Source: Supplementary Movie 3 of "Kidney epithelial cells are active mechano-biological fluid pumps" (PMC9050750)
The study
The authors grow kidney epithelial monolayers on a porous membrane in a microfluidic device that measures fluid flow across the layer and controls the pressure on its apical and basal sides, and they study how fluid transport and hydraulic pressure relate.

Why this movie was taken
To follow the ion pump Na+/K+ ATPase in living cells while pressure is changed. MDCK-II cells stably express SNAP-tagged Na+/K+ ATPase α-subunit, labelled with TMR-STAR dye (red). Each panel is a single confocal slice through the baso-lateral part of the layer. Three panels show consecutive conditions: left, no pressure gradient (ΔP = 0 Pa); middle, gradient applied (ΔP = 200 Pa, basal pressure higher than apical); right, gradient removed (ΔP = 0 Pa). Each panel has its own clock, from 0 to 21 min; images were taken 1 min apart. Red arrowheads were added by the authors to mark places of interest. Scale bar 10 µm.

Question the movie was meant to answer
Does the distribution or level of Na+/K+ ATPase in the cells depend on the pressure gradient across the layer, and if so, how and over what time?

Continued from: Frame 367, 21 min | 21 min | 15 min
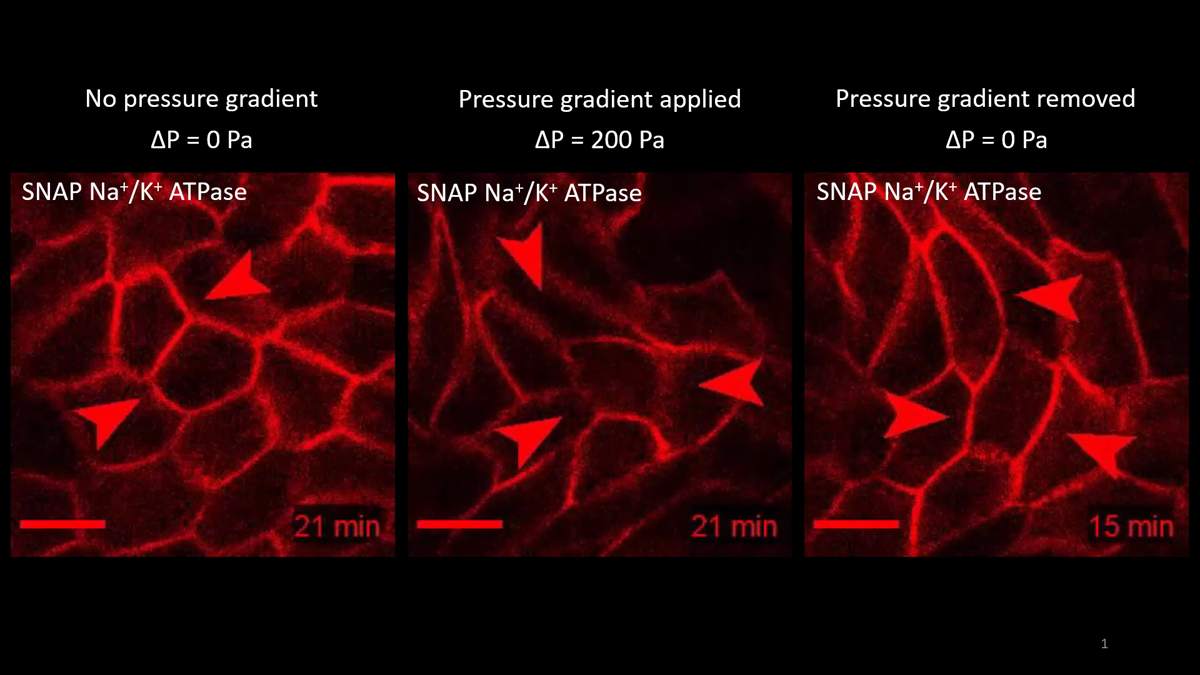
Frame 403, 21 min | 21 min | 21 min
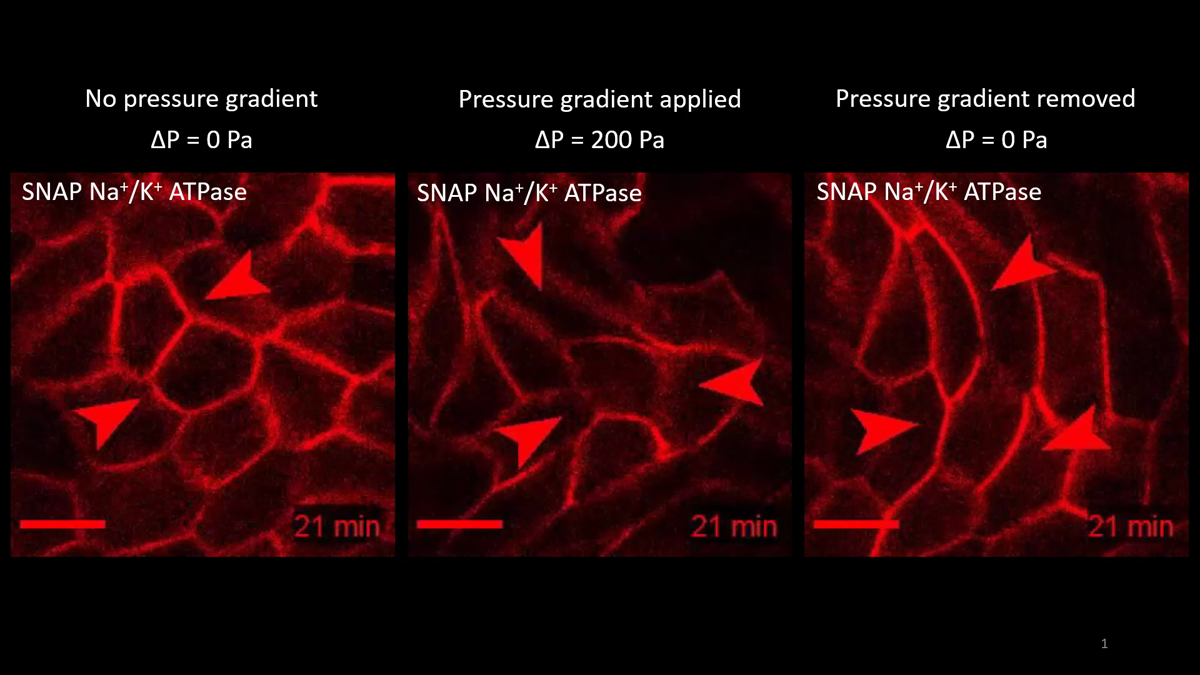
The cells end the series 21 min after release with Na+/K+ ATPase still at the side contacts that pressure had blurred, and sharpening now reaches a neighbour. The tall cell to the right of the central cell condenses its left border from a hazy, grainy band at 15 to 16 min into a clear line by about 20 min, while its right border straightens. The contact below it also firms up. Recovery is still incomplete: the central cell's top border stays barely traceable, its border with the cell below remains diffuse, its interior clears no further, and the oval cell's left border spreads again into a broad, grainy band from about 17 min.

Across the three series, the pump's lateral pattern changes under pressure and is partly reversible: border by border loss from about 5 min to the end of pressure, then return of key contacts within about 6 to 10 min. Existing pump probably redistributes through trafficking or re-anchoring, but the oval cell ends nearly twice as elongated as at the start of pressure, so membrane tilt remains a strong alternative. One slice cannot show total surface pump, and fluid transport is not measured here.

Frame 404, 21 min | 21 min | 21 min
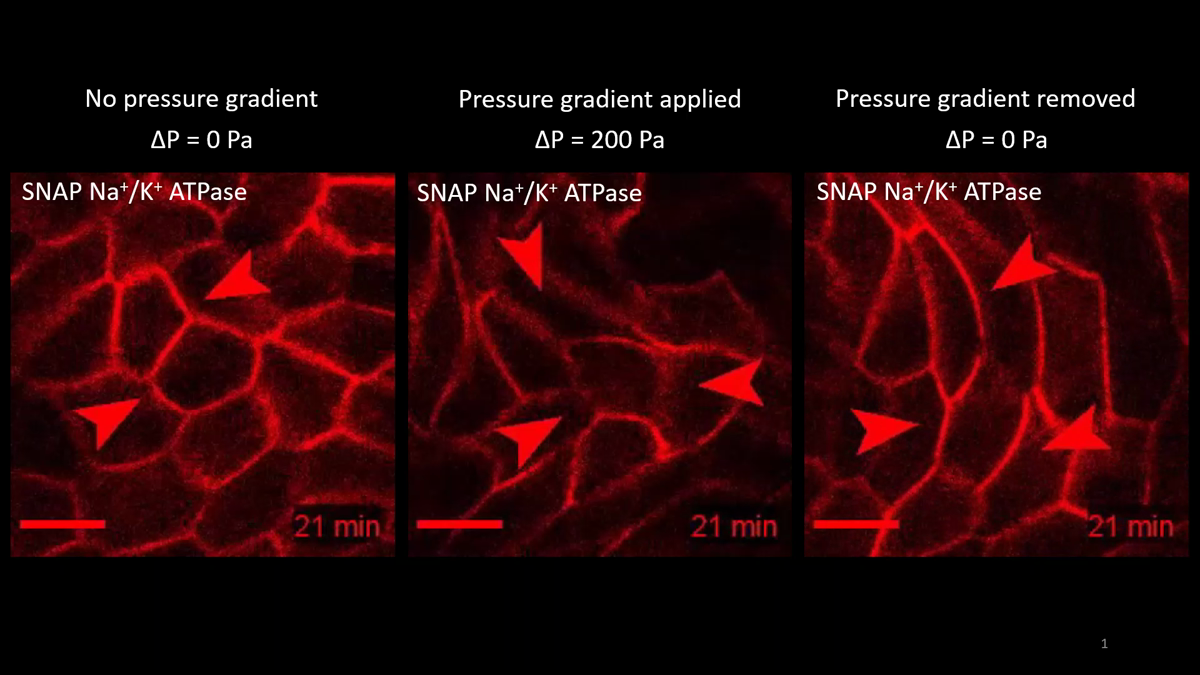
The cells show no further change: all three clocks stay at 21 min and every Na+/K+ ATPase-lined contact matches the previous frame, so this is the final image held and not evidence that the layer has reached a steady state.

Held together, the end states show a layer whose pump pattern is restored only in part. The unpressurized cells keep nearly complete outlines, the cells under 200 Pa have several blurred or broken borders, and the cells after release have strong side contacts but weak end walls, with more elongated shapes than at the start. Pump returning to the membrane and membranes standing upright again both remain possible. Separating them would need full-height stacks with a second membrane marker, or surface labelling of the pump. A longer recovery would show whether the end walls also regain it.

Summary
Na+/K+ ATPase in the lateral membranes of MDCK-II cells builds the Na+ gradient that powers solute transport, with water following; other work places net pumping from apical to basal [PMC10690596]. Without a gradient, the cells kept the pump at most contacts for 21 min, though borders remodelled and a few blurred. At 200 Pa basal pressure, loss went border by border: the oval cell's upper right border was grainy by about 5 min and diffuse by 8, the central cell's lower left corner was weak by 10, the contact these cells share first strengthened and then fell from 10 min to little more than a third of its peak, and the right-hand contact broadened after about 16 min. The central cell's interior more than doubled in brightness, while its top border and the arch of the cell below sharpened. After release, one border sharpened by 2 min, the central outline closed by about 6 min, and its left side was sharp by 9 to 10 min. Some haze remained and several end walls weakened as the cells elongated. Pump trafficking, altered anchoring and membrane tilt could all contribute.

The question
Partly. The pump's distribution in this slice changes with the pressure gradient: lateral signal becomes selectively blurred or broken from about 5 min to 21 min, diffuse signal rises inside the most affected cell, and key contacts return within 2 to 10 min of release. The unpressurized 21 min frame, the 200 Pa frames at 2, 10 and 21 min, and the removal frames at 0, 2, 6 and 10 min show this best. Bleaching alone cannot explain the recovery. Recovery is incomplete, since some end walls are weak at 21 min. A change in total level is not shown: average signal in the field falls only about 5% under pressure, and the three series are at different overall brightness, so they cannot be compared directly. The movie has one field and one slice, without a membrane reference or a time-matched control.

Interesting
First, pump signal rises inside one cell as its contacts fade. The central cell's interior climbs 2.3-fold over 21 min of pressure while the oval cell and the cell below it change little. Internalized pump or a slanted membrane entering the slice could do this, and one unpressurized cell brightened by about 40%. I am confident of the rise, not the cause. Surface-only labelling of the pump with full-height stacks would test it.

Second, neighbouring contacts respond oppositely, and borders sharpen after release before the haze clears. Contacts may differ in tension, spectrin anchoring or tilt, and the order favours membranes returning upright over reinsertion of an internal pool; new synthesis is unlikely to be the main source. The authors' separate F-actin movie shows rings and spots of actin appearing within about a minute of 200 Pa and largely gone by the first image after removal, so the cytoskeleton can respond before the pump pattern does. My confidence is moderate, given one field. Blocking endocytosis or actomyosin, with a second membrane marker, would separate these.

Third, the cells end elongated, with pump strongest on several long sides and weaker on some end walls. The oval cell lengthens already under pressure, from a length-to-width ratio below 2 to about 2.1, and reaches about 3 late in recovery. Pressure cycling may leave lasting anisotropic tension, but slow spontaneous remodelling could do the same; my confidence in a pressure cause is low. Longer recovery, unpressurized controls of equal duration, labelled myosin and laser cuts of contacts would test it.

